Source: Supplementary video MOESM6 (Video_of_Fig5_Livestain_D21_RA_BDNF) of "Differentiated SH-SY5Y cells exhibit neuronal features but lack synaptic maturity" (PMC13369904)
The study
The authors differentiate the human neuroblastoma line SH-SY5Y with several protocols for up to 28 days and use immunostaining, electron microscopy, patch clamp and live imaging to ask how well it serves as a model for synaptic studies.

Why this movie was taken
It is the live exocytosis assay on cells at day 21 of differentiation with retinoic acid and BDNF, without the extra neurotrophic factors used in other cultures. Cells were loaded with AM4-64, a dye that binds reversibly to plasma membrane and is taken up by endocytosis, using high-potassium stimulation; non-internalised dye was then quenched with SCAS. Cells were stimulated again with high potassium (70 mM KCl) during confocal imaging with a wide pinhole (about 1 µm focal depth). Single panel; colour appears to code dye intensity (dark blue low, green to yellow-white high). The methods give one image every 2 s for 3 min; the movie has 99 frames, so the exact timing and stimulation onset are unsure. No clock or scale bar.

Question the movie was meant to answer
How does the internalised dye signal behave during high-potassium stimulation, and is there evidence of vesicle exocytosis?

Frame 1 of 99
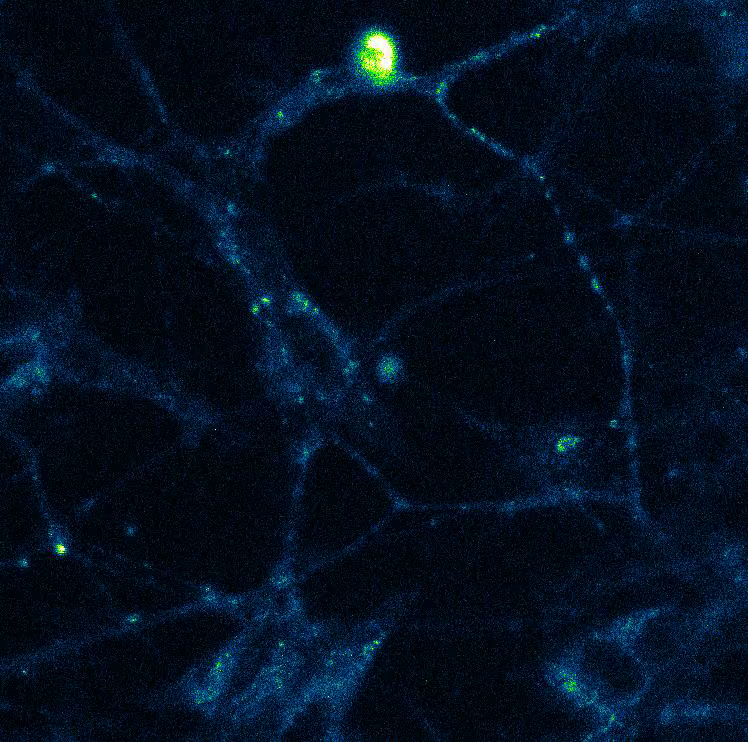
These SH-SY5Y cells, after 21 days in retinoic acid and BDNF, have built a neuron-like network: flattened cell bodies send out long, thin, branching neurites that meet and cross, and one neurite carries a string of bead-like swellings that may be varicosities. AM4-64 reports membrane the cells took in during the loading depolarisation. In neurons, high potassium depolarises the membrane, opens voltage-gated calcium channels and drives vesicle fusion; compensatory endocytosis then traps dye in recycled vesicles. A second depolarisation should make those vesicles fuse again and release dye, so puncta would dim, ideally abruptly and one by one, more than bleaching or focus drift explains.

At this point the cells hold dye in two forms. Discrete puncta sit along the neurites, in the beads and in the cell bodies, while a faint haze outlines somata and processes, probably residual surface dye plus unresolved small organelles. Puncta clustered within somata could equally be endosomes or lysosomes, which take up dye without being releasable, so loading alone does not prove synaptic vesicles. The intensely labelled round body on a neurite is probably a dying cell or debris that binds dye throughout. One frame cannot show release; it sets the baseline.

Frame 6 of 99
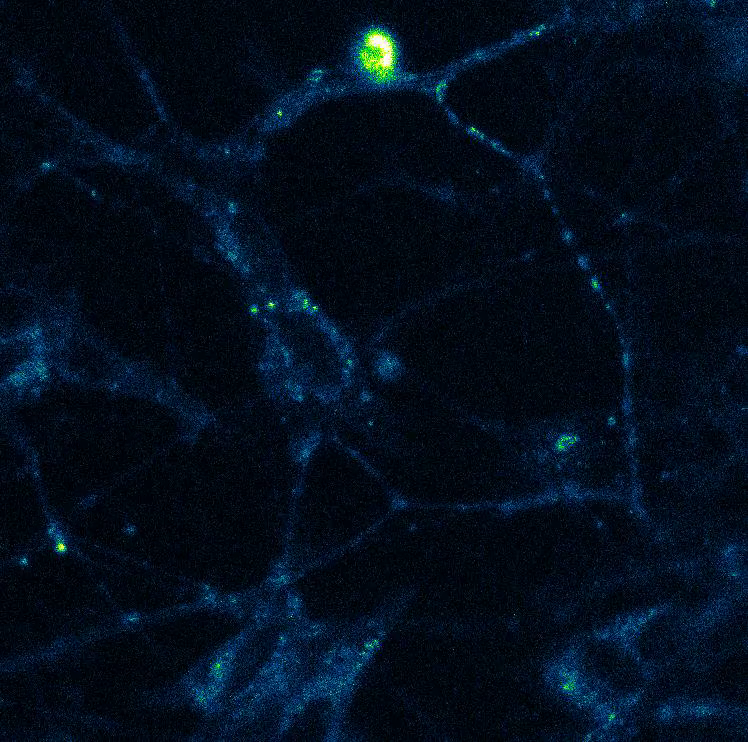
The cells have kept nearly all their internalised AM4-64 over these first five intervals, roughly 10 s if the stated rate applies. The puncta in the neurite beads, at the branch point and in the somata persist, and none shows a clear, lasting abrupt loss. High potassium may not have reached the cells yet, or these organelles may not be readily releasable; without a stimulus mark, the frames cannot separate these.

The clearest change is movement. Of the paired puncta beside the central soma, one shifts away from its partner and toward the cluster across the cell, mostly within the first two intervals, then holds its new place; the partner hardly moves and both stay bright. That relative motion cannot be whole-field drift. It is probably an endosome or lysosome making a short run along the cytoskeleton, though local jostling is possible.

The faint haze thins slightly and the dark, probably nuclear, area of the central soma stands out more. The diffuse round body beside the soma dims by about 40% and the spaces between cells darken slightly too. Bleaching, loss of residual surface dye or a small focus change would explain these without exocytosis.

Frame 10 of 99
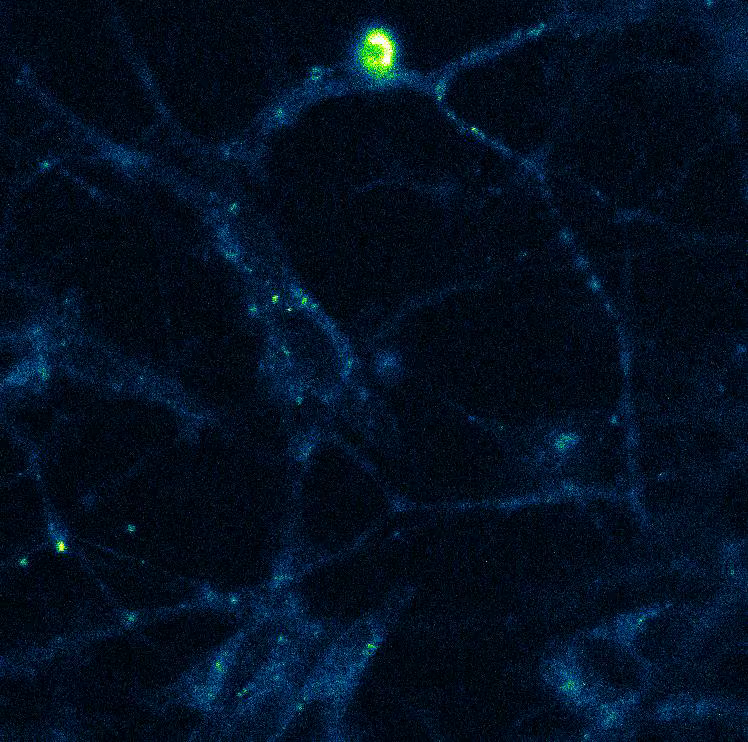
The cells hold their internalised AM4-64 almost unchanged up to frame 9, then many organelles change together within one interval. At frame 10 one of the paired puncta beside the central soma fades, as do the punctum in the process leading to the round body, several neurite beads and the cluster in the right-hand cell. An abrupt loss is what fusion should produce, but here puncta near the lower-left neurite junction brighten at the same moment, another appears next to the pair, the central nuclear shadow blurs and some processes look broader. Exocytosis would not do that; a focal shift would.

The medium between the cells also brightens all over the field in this one interval, by roughly a third. Solution being added could do both, stirring free dye and jolting the focus, so the potassium may be arriving now. That timing is a guess, and dye released from the cells would not be expected to appear evenly everywhere at once.

The other punctum of the pair, nearly still since frame 3, now lies displaced and still bright, so its transport looks intermittent. Release could be hidden within this step; only puncta that stay dark once the focus settles would support it.

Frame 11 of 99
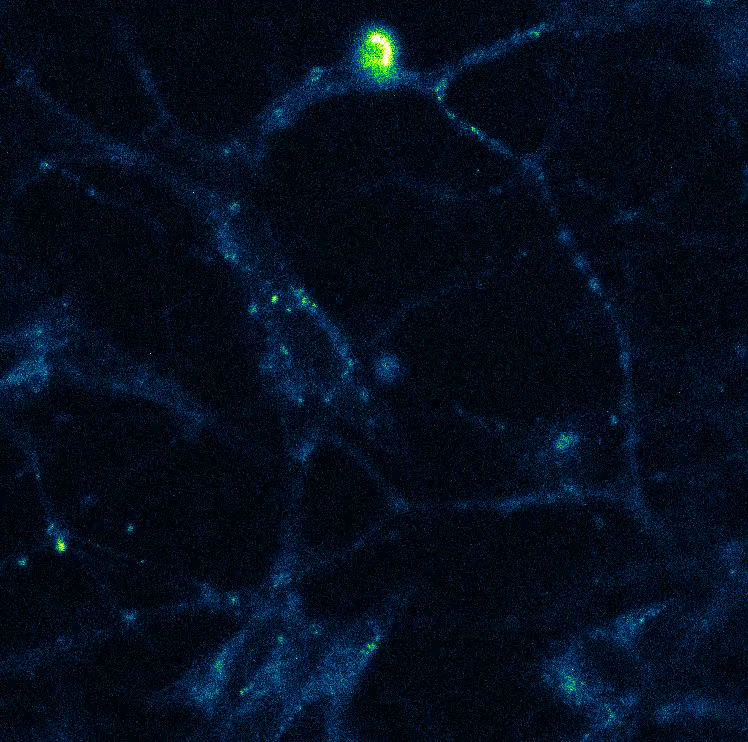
The cells have not yet regained the signal they lost in the previous step. The beads along the long neurite, the dimmed punctum at the central soma's edge and the cluster in the right-hand cell stay about as weak as at frame 10, and the punctum in the process toward the round body weakens further. Two weak frames in a row are still what release would give, so this interval alone does not settle the matter.

Several features still favour focus over vesicle fusion. The beads look broad and soft rather than simply missing, and puncta near the lower-left neurite junction, which had brightened as the beads dimmed, now fall back. The medium between the cells also drops part of the way toward its earlier level, so whatever disturbed the bath is still changing.

The central soma keeps other bright organelles: the displaced member of the former pair and the cluster across the cell hold their places and much of their dye. If potassium has arrived, it has not emptied these compartments.

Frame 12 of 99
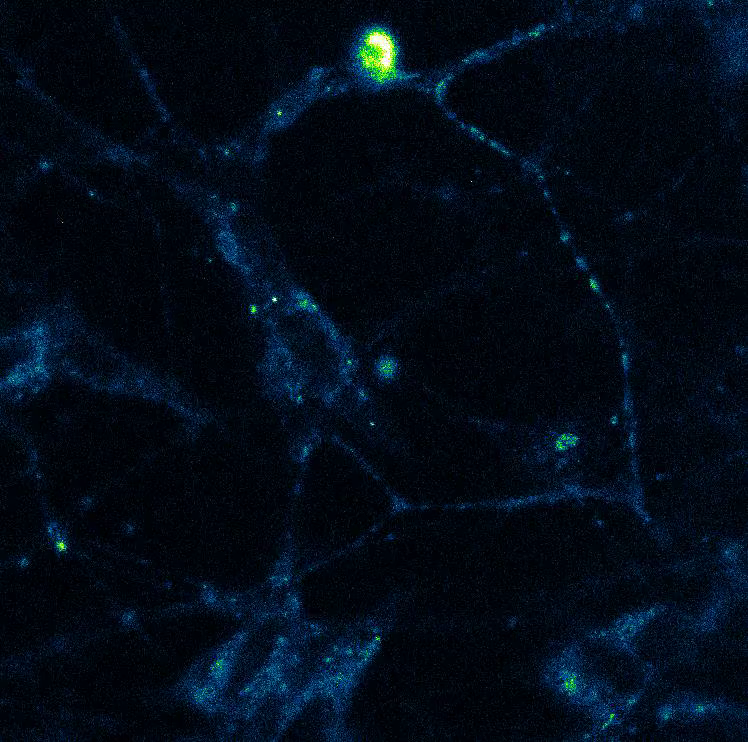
The cells show their dye-loaded compartments again in this interval, which argues strongly that the dimming of the last two frames was focal. Together, the beads along the long neurite, the cluster in the right-hand cell and the faded punctum at the central soma's edge return to about their frame 9 level. The punctum in the process toward the round body is compact and bright again, so I withdraw it as a candidate for loss: fused vesicles would not refill within a few seconds.

The medium between the cells does not return. It drops within this one interval to about two-thirds of its level before the disturbance, as if solution had been added and had diluted or quenched free dye. This is the best sign so far that the bath has been exchanged around the cells, although it does not show that potassium is in it or that the cells depolarise.

Some organelles do lose signal. A punctum inside the central soma weakens, and the bright body at the lower-left neurite junction is dimmer than before the disturbance, as are two small puncta near it. These could be fusion events, but they brightened when the beads dimmed, so they lie at another depth and may be leaving the optical section. The round body beside the soma flashes brighter in this frame, which also points to focus.

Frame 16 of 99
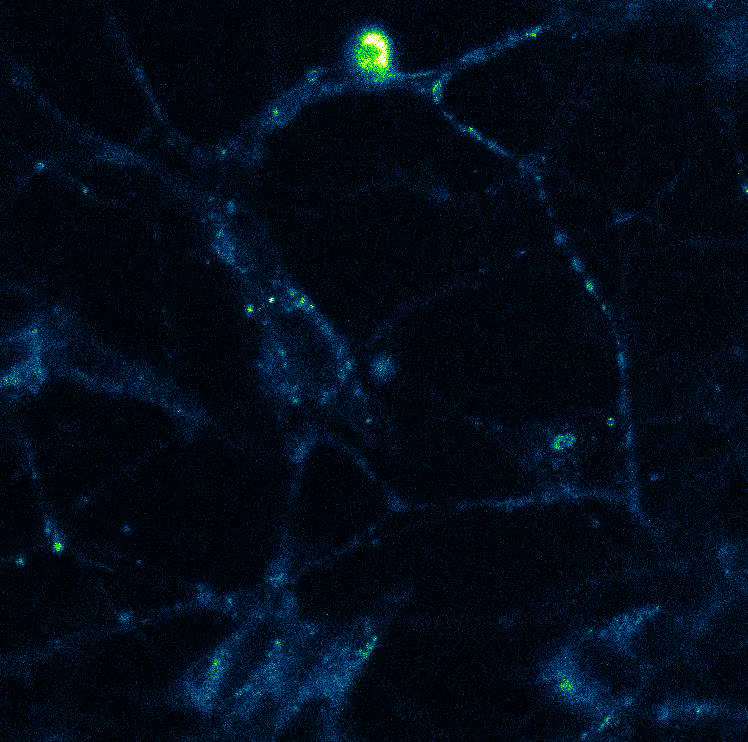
The cells still retain dye in nearly all their larger compartments, and the plane seems to be settling: the two bright organelles at the edge of the central soma keep their spacing, so their earlier movement has paused. Dye-bright spots near the neurite branch, which I listed earlier as persisting, are distinct. The cells as a whole shift sideways together between frames 14 and 16, without changing relative to each other, so this is the dish or bath moving rather than the cells.

The medium between the cells stays at its new, lower level while the neurite beads keep their frame 9 brightness. A changed bath around unchanged beads is what an added solution would leave if the beads were not releasing much dye.

The round, dye-filled body beside the central soma drops in one step at frame 13, but only from its one-frame flash at frame 12 back to about its level before the disturbance. It is therefore not a release candidate. The body at the lower-left neurite junction is a better one: it keeps fading through frame 16. Focus at that depth remains an alternative.

The punctum beside the long neurite and the cluster in the neighbouring cell now look ring-like. Dye in the outer membrane of large endosomes would look like this, and such compartments are probably not synaptic vesicles.

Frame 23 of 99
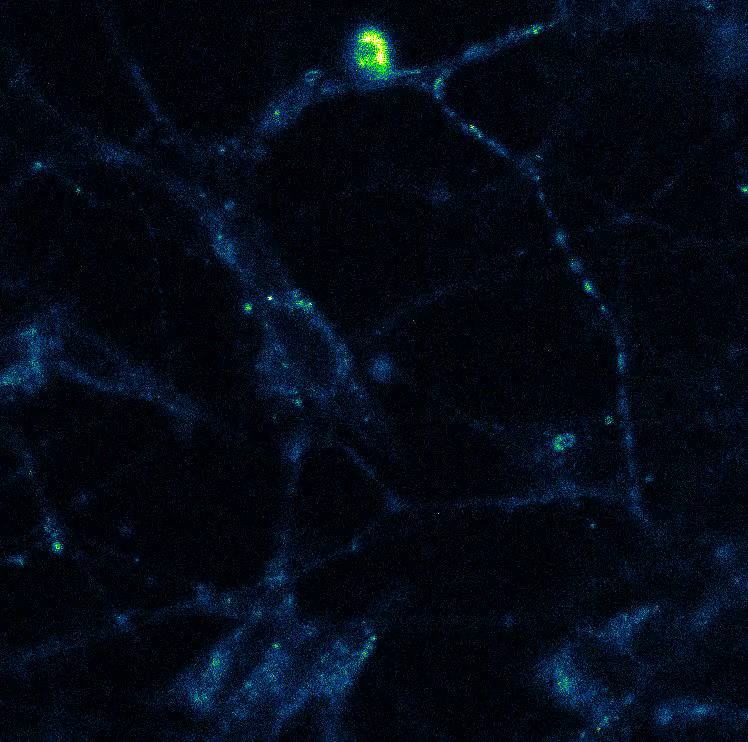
The cells keep dye in their main compartments through this steadier stretch of about 14 s, with no synchronous unloading. Most tellingly, the beads along the long neurite, where presynaptic-like vesicles would be expected, remain distinct, and the brightest is undimmed. The medium between the cells has stayed low since frame 12, so if that step marked the added potassium, some 20 s of exposure have not emptied these beads. In cultured cerebellar neurons, by contrast, potassium depolarisation lowers FM4-64 signal at nerve terminals (PMC2225589).

One site does lose dye. The body at the lower-left neurite junction fades smoothly to about 60% of its level before the disturbance, and the small puncta near it fade too. Uniform bleaching would have dimmed the beads as well, so this is either local release or a lasting difference in focus there. These puncta moved opposite to the beads at frame 10, which favours focus.

The two bright organelles at the central soma's edge stay almost fixed in spacing and intensity, as expected for anchored or paused endosomes. Small puncta around the nucleus and in the lower-right cell weaken piecemeal, while the nuclear shadow clears. The round body beside the soma is a slightly dimmer, diffuse disc, consistent with slow focal drift.

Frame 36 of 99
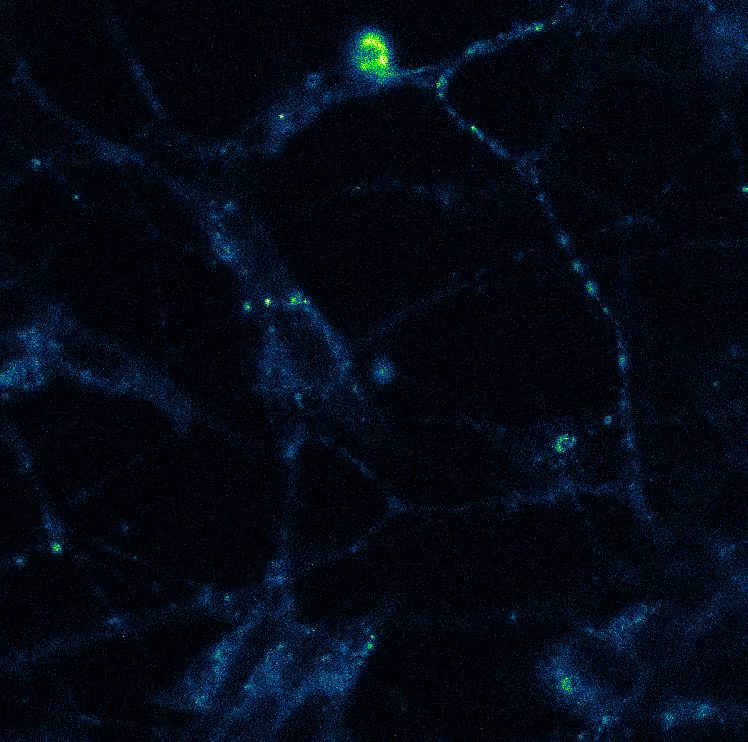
The cells still hold dye in most of their large compartments after about 26 s more at the stated rate, and no wave of release passes through the network. The beads of the long neurite, the most presynaptic-like sites here, stay in register and within roughly a tenth of their early brightness, so any loss from them is small. The dye in the central soma's edge cluster and the neighbouring cell's ring-like body also persists, which fits endosomes or lysosomes that do not fuse readily on depolarisation.

The body at the lower-left neurite junction, which faded after the bath changed, has levelled off at about 60% of its early signal. Puncta around the central soma and in the lower-right cell are also somewhat dimmer on average, and a few small ones are gone. Because the beads have not dimmed with them, bleaching alone does not explain the pattern. A slightly tilted or shifted focal plane would, and single fusions could add to it.

The large round body on the neurite has lost a good part of its dye signal, steadily rather than in a step. A loosely attached dying cell or debris leaving the plane, with some bleaching, would do this. The middle punctum at the soma's edge shifts slightly, probably jostling rather than directed transport.

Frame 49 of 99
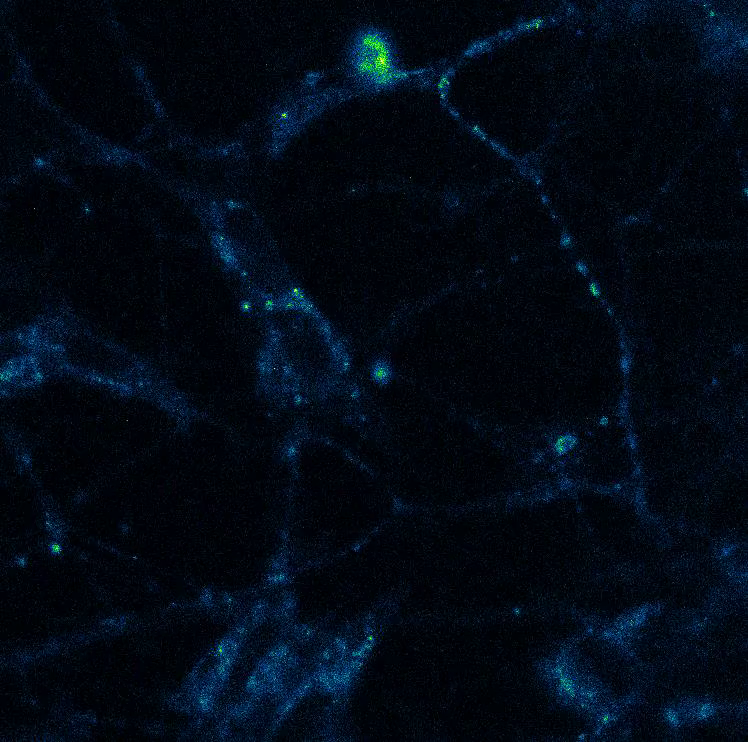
The cells are still storing and moving dye-loaded organelles rather than unloading them: about 26 s more pass at the stated rate without a wave of dimming. The long neurite's beads stay labelled; a bead on its lower, straight stretch weakens, but the brightest one above it does not, so no coordinated release is evident.

Trafficking is clearer. A small punctum in the upper-left network makes little net progress until about frame 43, then travels steadily away from a nearly stationary neighbour, following the thin neurite to its bend and keeping its dye. This is probably an endosome or other carrier on a microtubule track, starting after a pause.

At the central soma's edge the cluster loosens into separate puncta, consistent with endosomes rearranging locally. The middle punctum beside it loses about half its peak brightness in one step at frame 37 and slips slightly. That looks like release, but its total signal stays near the level it had at frames 12 to 34, so the organelle has probably moved in depth and blurred.

The round body beside the soma has regained a more compact, brighter core, as a focal change would give.

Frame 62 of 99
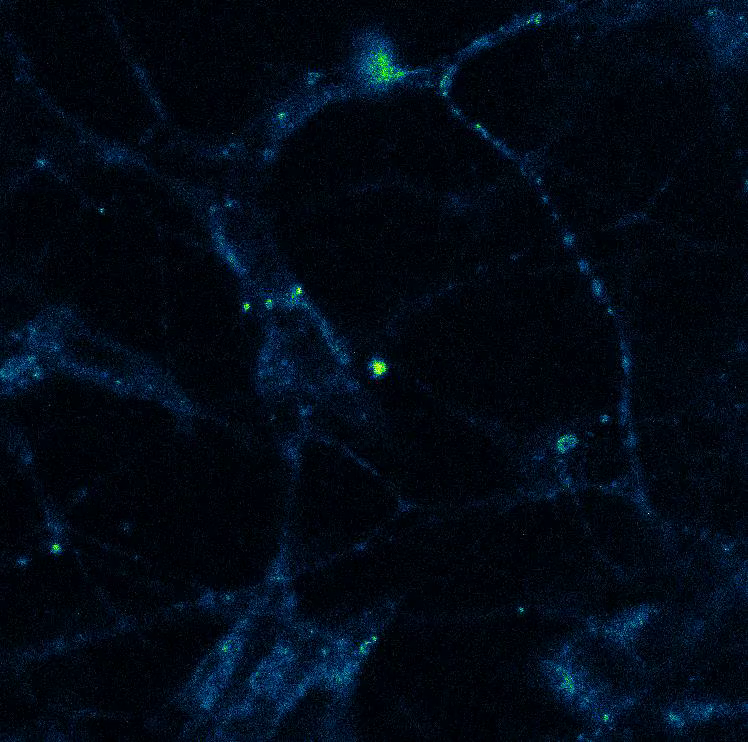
The cells keep most of their internalised dye, but the long neurite now gives a candidate for release. Its brightest bead stays strong until about frame 58, then dims over the next frames to roughly two-thirds of its earlier level, while remaining the brightest bead. Vesicle fusion could do this. However, the bead just above it softens too, and the round body beside the soma, brightening since about frame 53, doubles by frame 57 and stays bright, which exocytosis cannot explain and a focal shift can. Defocus is at least as likely as release, and no wave of loss spreads along the neurite.

The small carrier in the upper-left network passes the bend of its neurite and continues along the next branch, then stops at about frame 60 with its dye intact. Such pause-and-run behaviour fits an endosome pulled intermittently by microtubule motors, though the motor is inferred.

The network itself is also slowly deforming: the long neurite has moved several per cent farther from the central soma while its beads keep their spacing. Tension or flow in the bath could pull it, and the beads travel with it as fixed parts of the neurite. The organelles at the central soma's edge stay parked and labelled, again behaving like a retained endosomal pool.

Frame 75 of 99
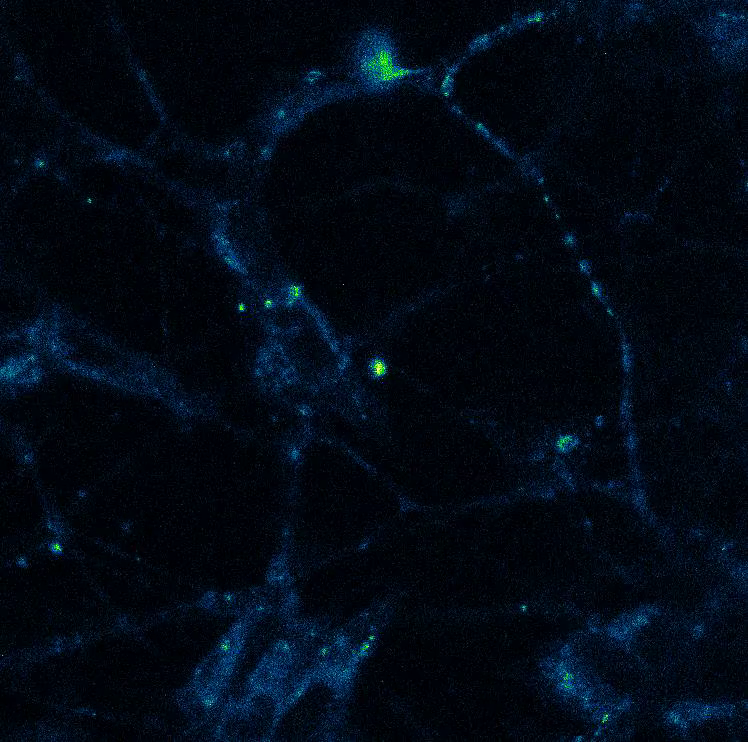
The cells keep their dye through roughly another 26 s at the stated rate, and the latest release candidate recovers. The brightest bead on the long neurite climbs back to its earlier level from about frame 67, and its neighbour sharpens at the same time. Vesicles that had fused would not refill together, so I withdraw that bead: its dimming was probably focal. A slow focal change could also explain the neighbouring cell's ring-like body now looking more compact.

Transport continues without dye loss. The small carrier in the upper-left network stays nearly parked until about frame 67, then runs back along the branch it had entered, toward the bend and the stationary punctum it left earlier. Such a reversal is typical of endosomes pulled by opposing microtubule motors, kinesin and dynein, though this is inferred. The outermost punctum at the central soma's edge creeps slightly away from its neighbour.

The long neurite continues to edge away from the central soma with its bead spacing unchanged, so its beads are carried with the neurite rather than along it. The free organelles are behaving as mobile or retained endosomes, with no sign of a synchronously released pool.

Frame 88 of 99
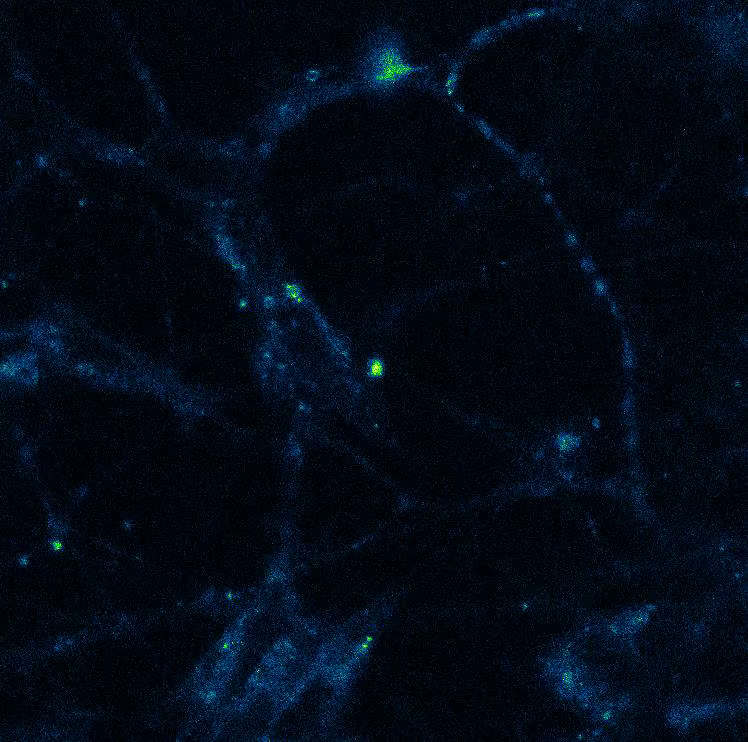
The cells hold their dye-loaded organelles almost steady until about frame 86, then many change over the next two frames. The middle punctum at the central soma's edge is a faint disc at frames 87 and 88. The punctum in the process toward the round-body neurite becomes very faint, and the neighbouring cell's ring-like body loses its bright core at frame 88. The long neurite's brightest bead nearly disappears at frame 87 and is partly back at 88, just when the beads above it soften.

Depolarisation-driven fusion could dim many sites at once, but dye lost by fusion would not return to a bead in one interval. The processes also look broader, brightness is uneven across frame 87, and the lower-left puncta sharpen. That mixture repeats frame 10, where most signals returned, so a focal or mechanical disturbance is the likelier cause. The medium between the cells brightens only slightly, so a second addition of solution is possible but less well supported than at frames 10 to 12.

The central soma's edge cluster spreads into several puncta from about frame 84 while staying bright, probably endosomes rearranging locally. The small carrier in the upper-left network makes little net progress and sits near its neurite's bend, so its reversed run has paused.

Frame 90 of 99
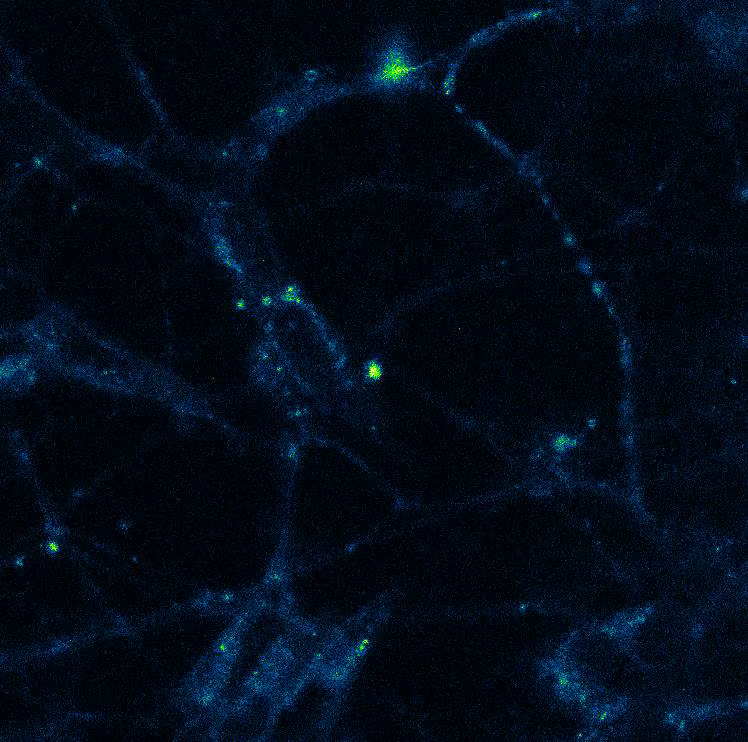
The cells recover much of the dye signal that seemed to vanish at frame 88, so that dimming was almost certainly focal and I withdraw it as a candidate for release. Within one interval the middle punctum at the central soma's edge is again compact and bright, and at frame 90 it sits with its two neighbours in the same arrangement. A punctum is again distinct in the process leading to the round-body neurite, the neighbouring cell's ring-like body regains some of its core, and the brightest bead on the long neurite strengthens, though its neighbours are still soft. Compartments that had fused could not refill together within a few seconds from a medium whose dye has been quenched.

The whole network also jumps sideways together between frames 89 and 90. A knock to the dish or stage, or solution moving, would shift both position and focus; the cells themselves do not rearrange. Their thin processes and the central nuclear shadow become clearer. The soma's edge cluster remains spread into several labelled puncta, which fits retained endosomes. Small fusions could be hidden within the disturbance, but no lasting, coordinated unloading is visible in the beads.

